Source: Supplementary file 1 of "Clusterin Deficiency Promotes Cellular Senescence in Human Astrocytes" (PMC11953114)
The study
The authors use siRNA to lower clusterin (CLU), a glycoprotein, in two cultured human astrocytic lines, CCF-STTG1 astrocytoma cells and SV40-immortalized non-transformed astrocytes (INHA), and compare them with cells given a non-targeting siRNA (siNC).

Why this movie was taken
It is one of four time-lapse files used to follow the cultures after transfection, recorded with a CytoSMART Lux2 Duo system. Transfection was reverse: cells are plated together with the siRNA mixture (25 nM), which stays on for 72 h. The image is a single greyscale, label-free, transmitted-light view; there are no fluorescent markers. The caption and frames do not say which cell line or which siRNA (siCLU or siNC) this file shows; the four files may be the two lines with each siRNA, but this is unsure. The frames show no clock or scale bar, and the frame interval is not given; the text refers to three days after transfection.

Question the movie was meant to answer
How do the number, shape and behaviour of the cells in this culture change over time after siRNA transfection?

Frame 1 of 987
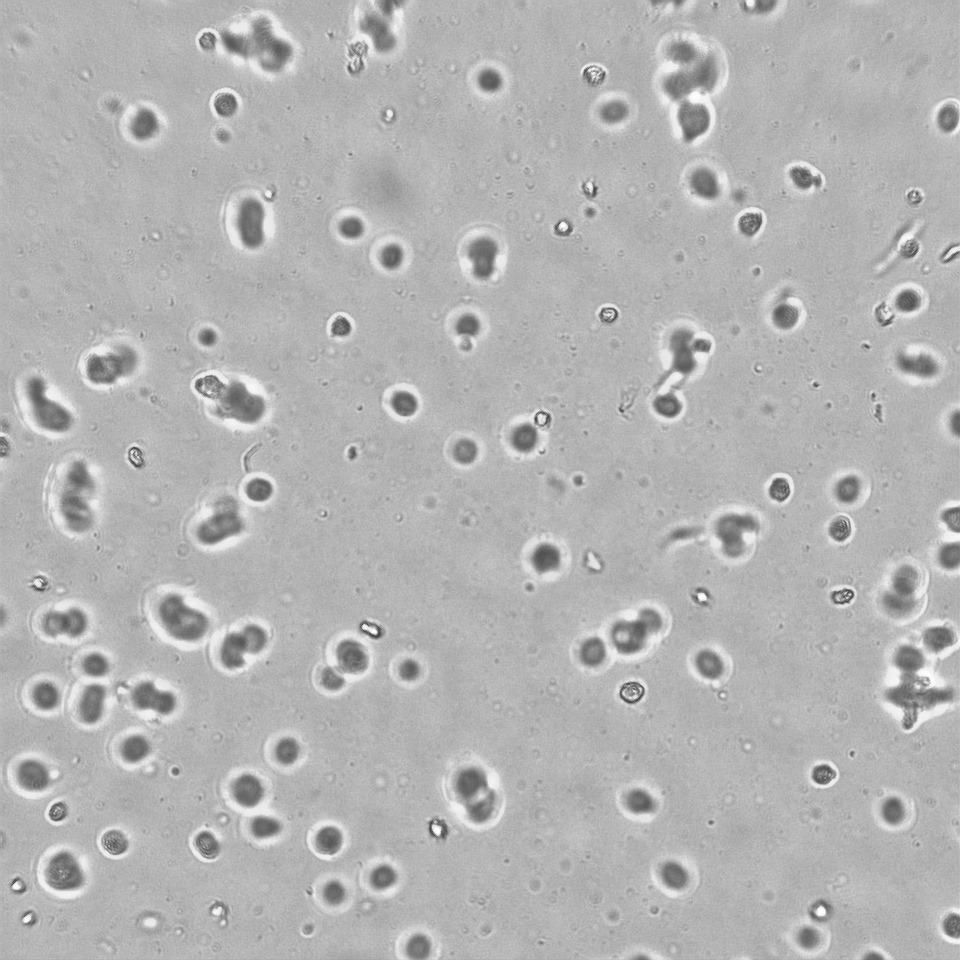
These are human astrocytic cells just after plating, still rounded and not yet gripping the dish. Nearly all are near-spherical bodies with bright halos, alone or in clumps of two to several that probably survived detachment as incompletely separated groups, and many sit slightly above the focal plane, as thick, unspread cells do. Adherent astrocytes normally engage the substrate through integrins, build focal adhesions and actin-rich lamellae, flatten, extend processes, then migrate and divide, rounding up again only for mitosis or when dying. Roundness here therefore most likely reflects recent detachment.

Because transfection is reverse, the cells are meeting the siRNA complexes as they settle. Once inside, siRNA loads into RISC and cuts its target mRNA, but existing protein must still turn over, so this frame is effectively a pre-knockdown baseline. Clusterin is a mostly secreted chaperone, linked in other work to stress resistance and survival; the experiment asks whether losing it changes growth, shape or viability. Whether this culture received siCLU or siNC is unknown.

Small, wrinkled, refractile bodies among the cells are probably dead cells and fragments from handling. A few thin, elongated pieces could be early processes or remnants. Density is low, leaving ample free substrate for spreading and proliferation.

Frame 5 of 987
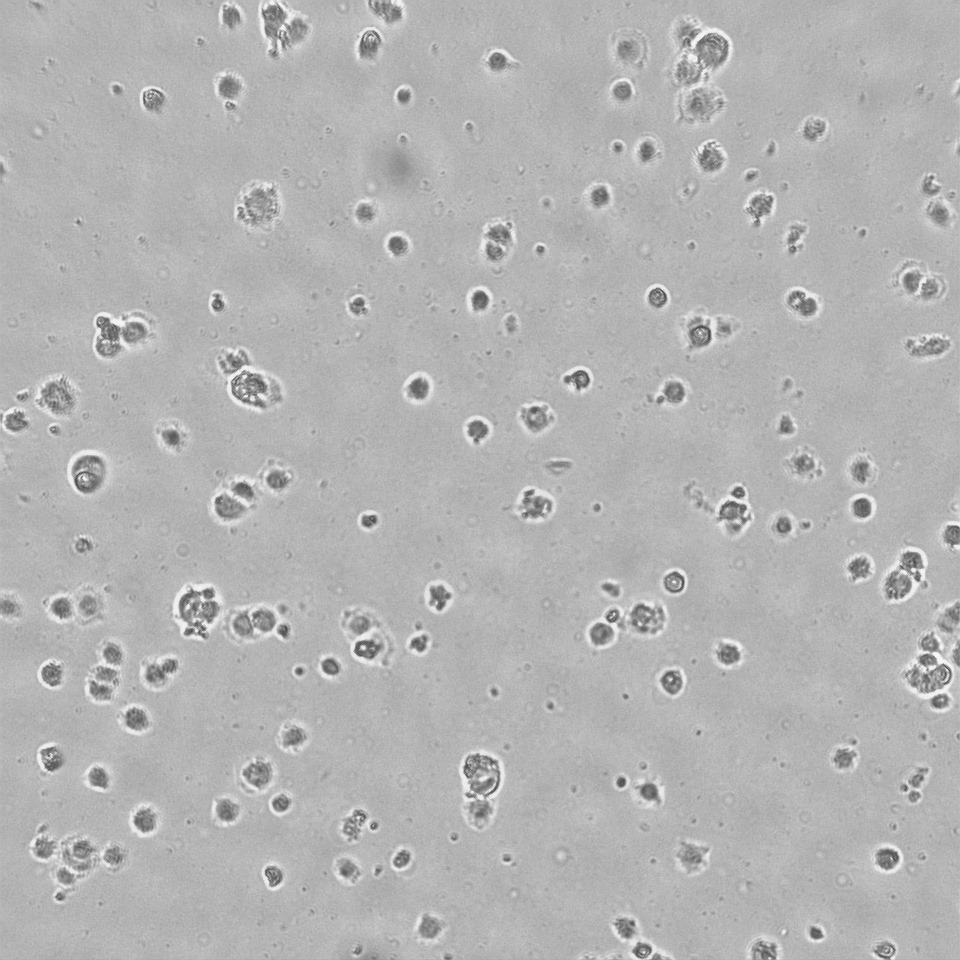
The cells are settling and making their first contacts with the dish. Early on they change position relative to one another, but they then hold nearly the same places, as expected once adhesion begins. Their outlines, at first mostly smooth, become ragged with small knobs and spikes, and several cells now have a thin, pale skirt around a dense centre. This fits integrin engagement driving actin-based filopodia and early lamellae, although the rounder knobs are probably blebs, which can mark either normal early spreading or stress. No cell has flattened fully or extended a long process. The apparent shrinkage since the start is mainly sharper focus.

Clumps remain, some holding large, round, sharply bounded bodies that could be vacuoles, swollen blebs or engulfed neighbours; some of these cells may be dying. Most of the earlier thin pieces are gone, so they were probably loose remnants rather than processes. It is likely too early to credit clusterin loss.

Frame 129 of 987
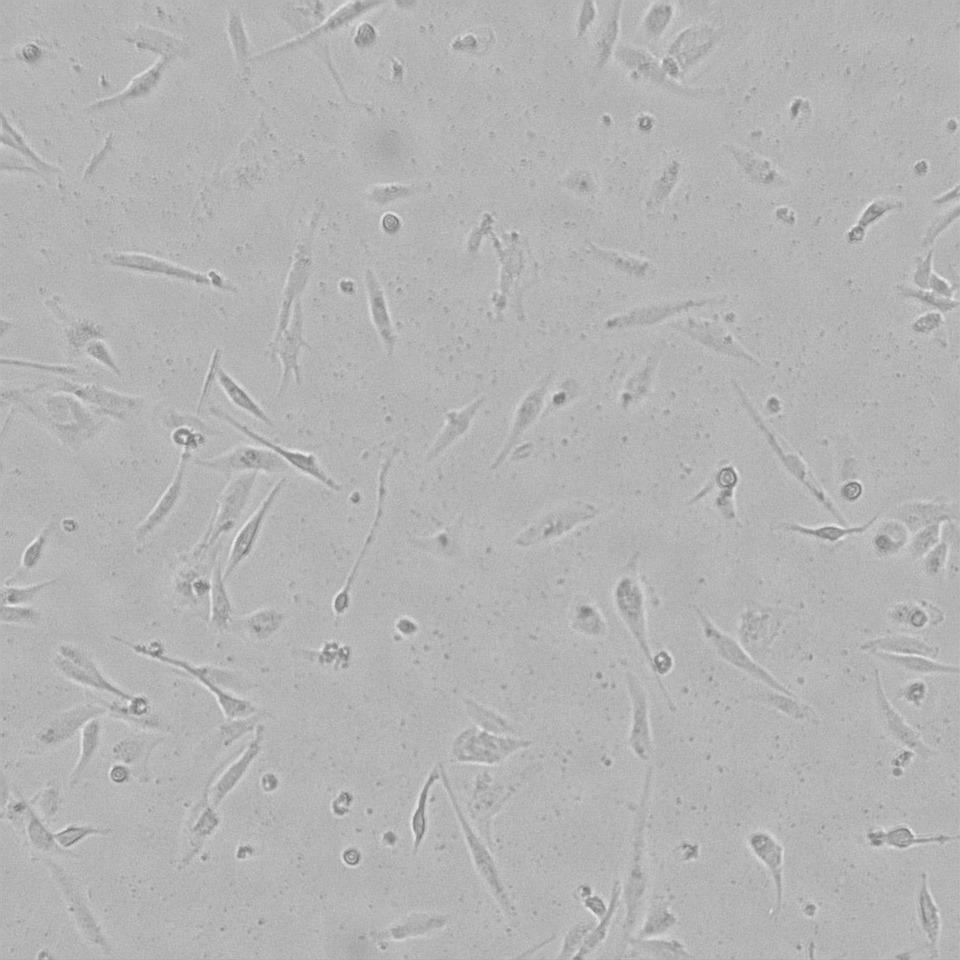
The astrocytic cells have gripped the dish, flattened and then polarised. Spreading comes first and fast: by about frame 26 many are broad, thin sheets with ragged edges, as expected when Rac-driven lamellae advance over new integrin adhesions. Elongation follows more slowly, and by frames 67 to 88 many are spindle-shaped, probably through Rho-driven contraction and microtubules stabilising one axis.

Polarity brings migration. Clumps loosen as cells crawl out of them, and one cell's body moves away from a long, thin tail, suggesting its rear adhesions release slowly. The clumps therefore held many viable cells, so my earlier suspicion of dying cells applies to only part of them. The small round bodies have mixed histories. Many never spread, but three cells that had attached round up near frames 97 to 113 and stay compact, which fits death; one smooth sphere sitting on a spread cell instead flattens near frame 89, so roundness alone is not death.

Spread cells are fainter because they are thinner, not lost. Attachment and motility are clearly intact, but without a matched control this says nothing about clusterin, whose protein may still be largely present.

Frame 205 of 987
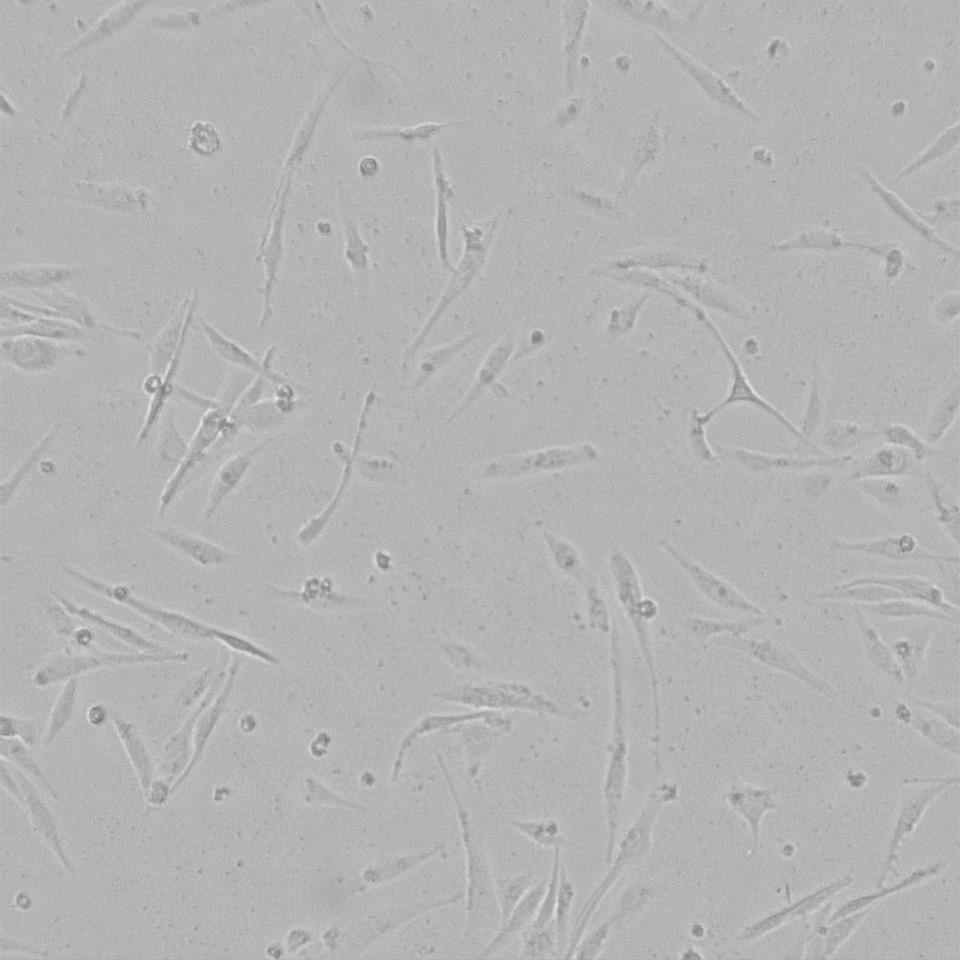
The astrocytic cells have finished spreading and now stretch, crawl and sort against one another, and one of them divides. At the lower edge of the culture a cell rounds into a sphere by frame 135, blebs near frame 143, is two apposed lobes by frame 147, and by frame 155 both parts are flattening, which fits mitotic rounding, actomyosin-ring cytokinesis and re-adhesion.

The others remodel adhesions and cytoskeleton at their own pace. A ragged, many-armed cell gathers by about frame 180 into a single spindle, and another spindle switches to a three-armed shape whose long arms reach neighbours, probably as competing protrusions pull against anchored tips. The long-tailed cell corrects my reading of slow rear release: its tail thins to a beaded strand, its far end stays put, and by frame 205 the strand thickens again, probably as cytoplasm flows back into it.

Near the crowded spindles one cell contracts to a round body by frame 177 and stays a small knobbly cluster, so it has probably died. A knobbly body appears near frame 173 on bare substrate with no cell there before, so it most likely settled from the medium. Motility continues, but no clusterin effect can be read.

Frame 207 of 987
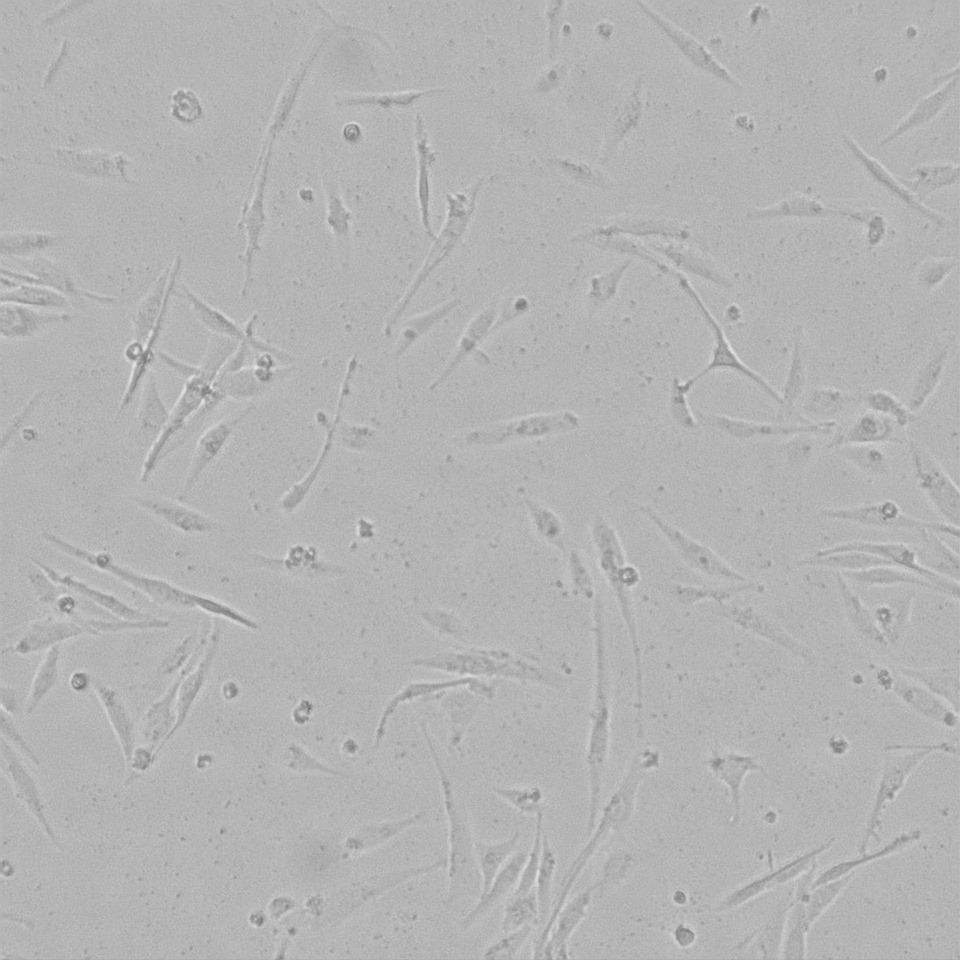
The astrocytic cells did not visibly migrate, divide or die in this short interval. The whole culture shifts by the same amount in the same direction, and debris moves exactly as far as the cells, so this is the dish or the optics being displaced, not collective migration, which would leave inert particles behind.

Relative to one another, the cells hold their positions and shapes. The three-armed cell keeps its contacts with its neighbours, the spindles stay aligned side by side, and only slight changes in edges and arm texture remain, within what protrusion or focus could produce. At this sampling, crawling is slow compared with the frame interval.

The small round bodies also keep their places, including those riding on spindle cells, so they are probably stuck to cells or dish rather than floating freely. Nothing here bears on clusterin.

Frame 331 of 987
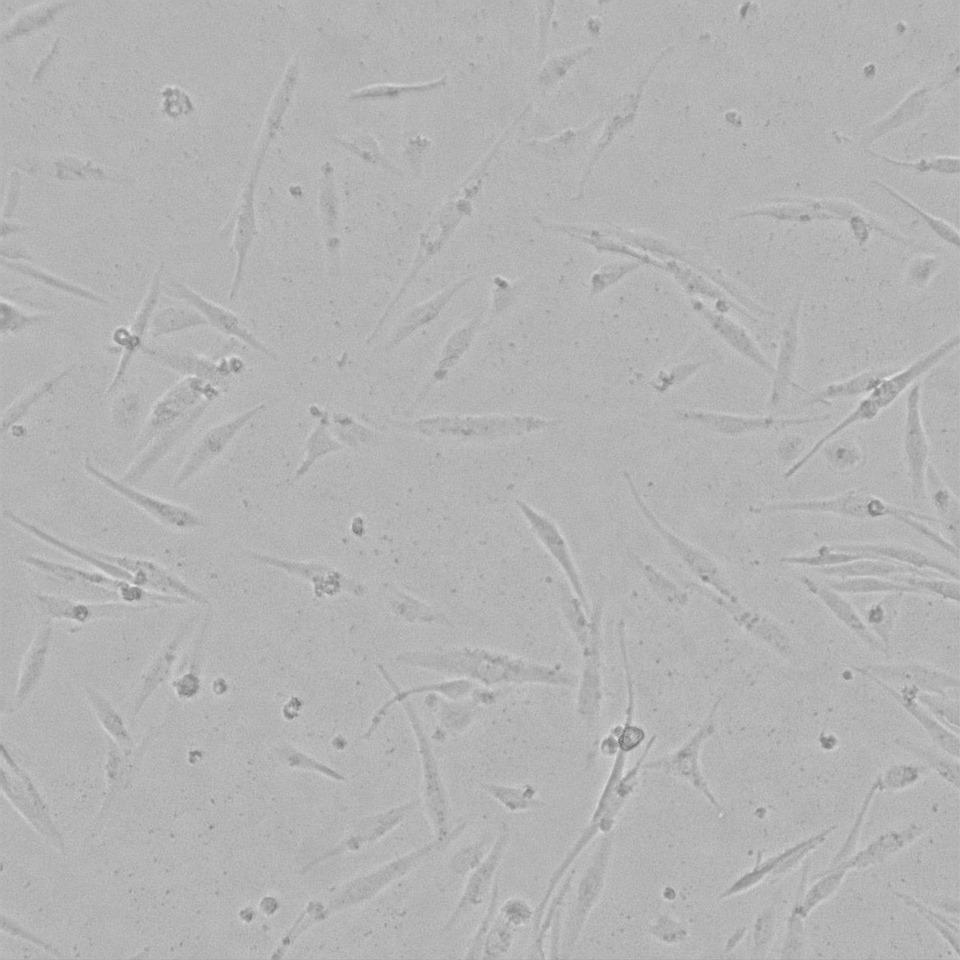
The astrocytic cells keep crawling and re-polarising, while several round up and probably die. The three-armed cell gives up its branched shape and becomes a spindle beside its neighbours, as if one axis won the pull between its protrusions. Another many-armed cell contracts into a dense body, then re-extends its arms, so compaction alone is not death. From the crowded, vacuolated group, a long, dense spindle emerges, again showing live cells there.

At the tip of a spindle group a body rounds up by about frame 257, stays smooth for some 20 frames and collapses to a dark knob by frame 281, probably a cell dying; another knobbly body, present from about frame 248, never re-spreads. Between frames 317 and 319 a long-tailed spindle collapses: its broad upper body vanishes, and a dense, bright-edged body with the small rider beside it appears far down its tail, leaving a thin strand behind. Such speed suggests that adhesions let go under actomyosin tension, and the rider must have been attached to the cell. This could be mitotic entry or death, but by frame 331 it has neither cleaved nor re-spread. I see no completed division, and these few events cannot be tied to clusterin.

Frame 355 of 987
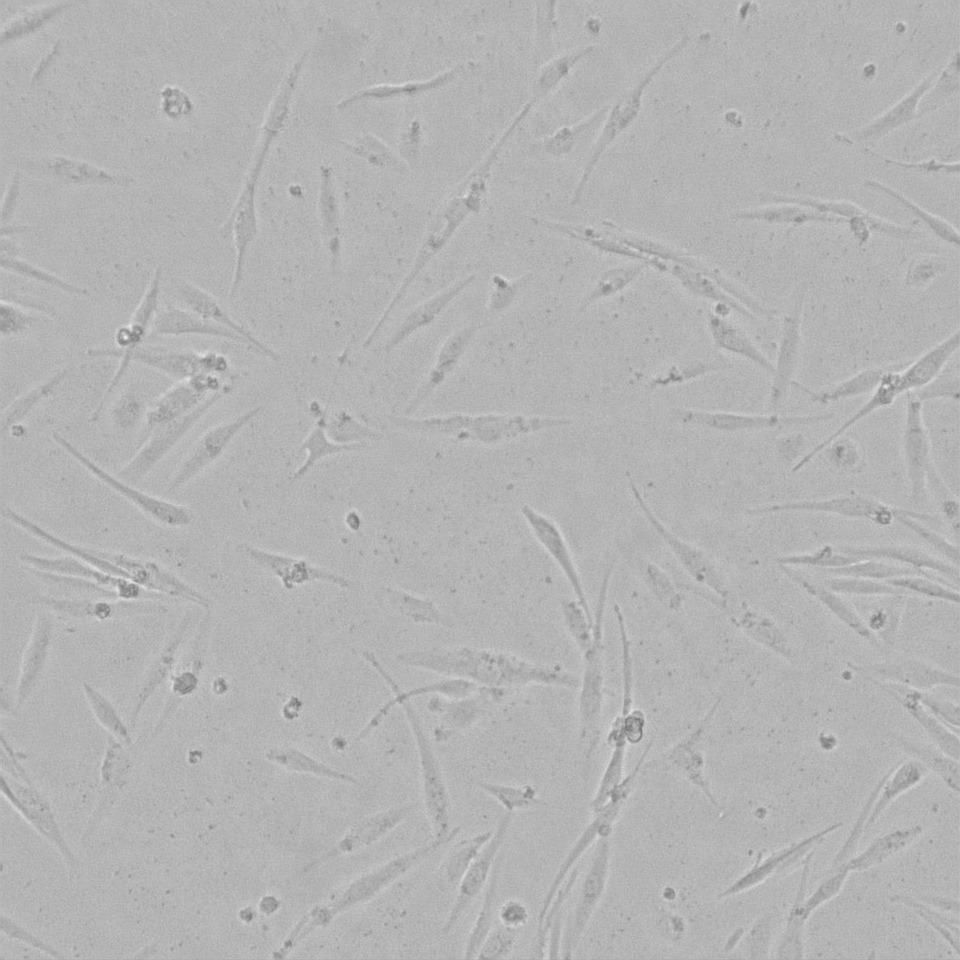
The astrocytic cells keep migrating and extending processes. One spindle lengthens its thin end while its broad body barely moves, so protrusion is outpacing body translocation. A compact, many-armed cell sharpens into a star; by frame 355 one thin arm appears to meet the tip of a long spindle. Its concave edges suggest actomyosin tension between anchored tips.

A cell carrying a knobbly cluster extends a process on one side, while the cluster moves steadily the other way, faster after about frame 347. Nearby debris moves much less, so the cluster is probably attached to the cell and carried by body movement or surface flow, supporting the rider interpretation.

The cell that had collapsed and rounded up on the long spindle has not re-spread; it is now a smaller, lobed body beside a persistent, thick spindle process. This could be blebbing death or late division, but I see no two spreading daughters, and it has stayed round and lobed for more than 30 frames. The thick process below it probably belongs to another cell lying along the same track. Clusterin's role remains unreadable.

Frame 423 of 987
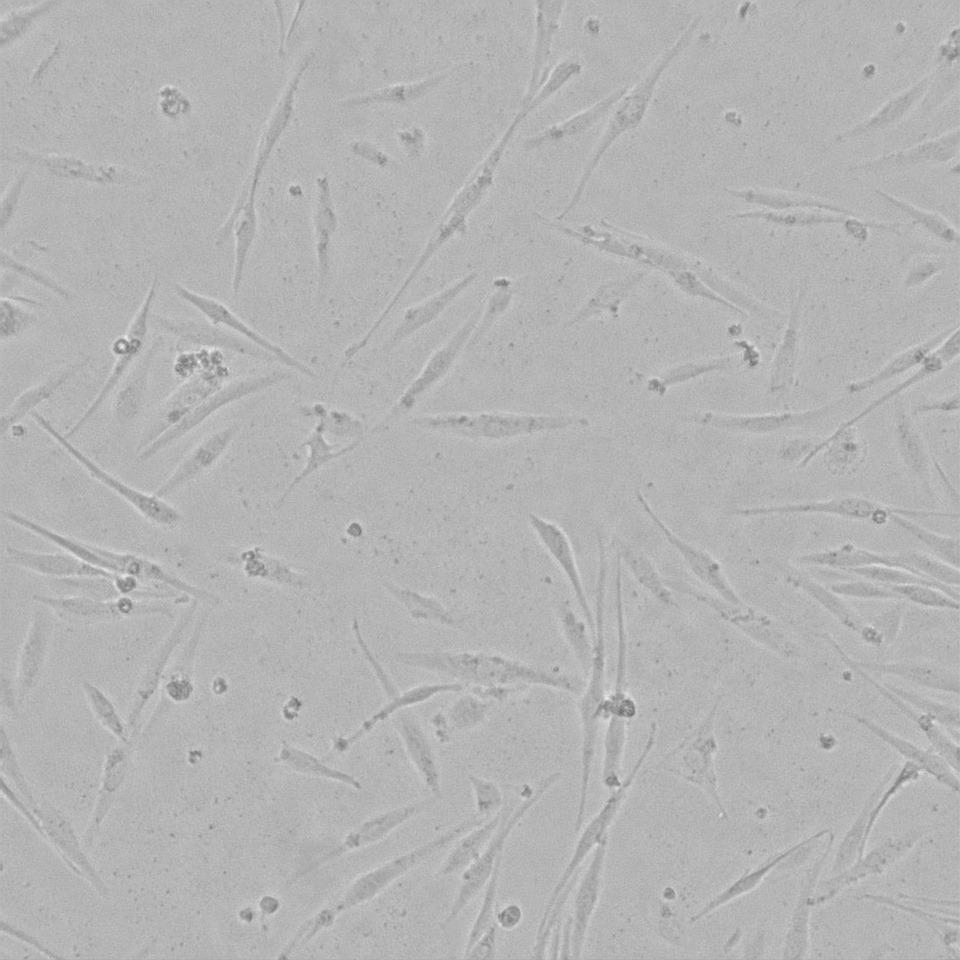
The astrocytic cells keep lengthening and exchanging contacts while at least one probably dies. A spread cell beside an upright spindle loses its flattened body around frame 389 and is replaced by a compact, beaded cluster that persists without re-spreading, which fits apoptotic contraction and blebbing. The lobed body on the long spindle also shrinks and darkens with no spreading daughters, so death is now likelier than division there.

The living spindle beneath it looks healthy: it and its neighbour extend thin processes in parallel, probably by actin-driven tips with microtubules supporting the shafts. The star-shaped cell loses its arm to the long spindle's tip and instead meets another spindle advancing toward it, so its contacts are transient.

In the vacuolated group, separate round bodies gather into one cluster by about frame 412, perhaps dead remnants drawn together as cells move, or fresh blebbing. Sporadic death cannot be assigned to clusterin loss without the control.

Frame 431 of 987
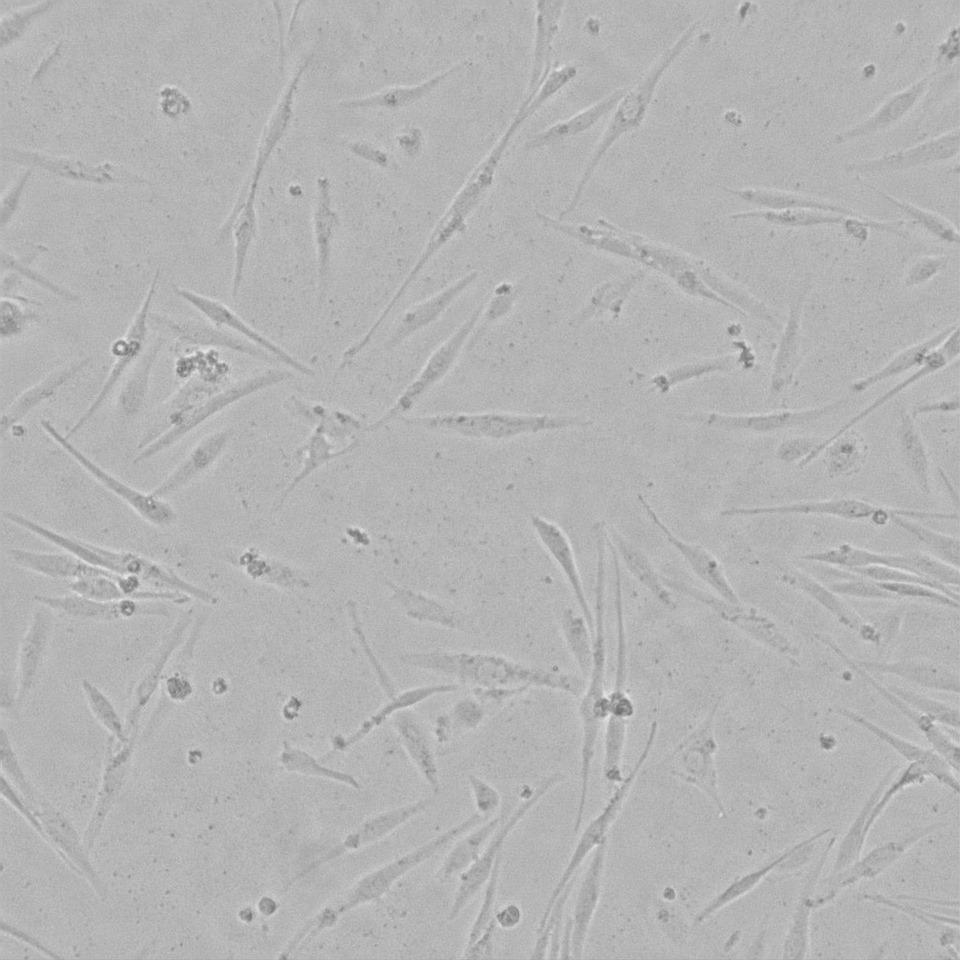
The astrocytic cells keep making small adjustments to shape and contact. A round body on open substrate stays compact through frame 429, then at frame 431 shows an irregular, lobed outline. Neighbouring debris does not change this way, so tumbling of a loosely held dead cell or clump is as likely as late fragmentation, and one frame cannot decide.

The two parallel spindles draw their tips closer together, the one beside the lobed remnant apparently leaning toward its partner, as if contact or shared adhesion guides the ends. At the far side of the culture, a long spindle shortens slightly from both ends, consistent with actomyosin contraction outpacing protrusion. The star-shaped cell still touches the long spindle, and the vacuolated group's cluster persists without re-spreading.

Among the parallel spindles that carry small riders, a faint, flat cell begins to thicken at frame 431, the sort of change that precedes either rounding or retraction. I see no completed division, and nothing here bears on clusterin.

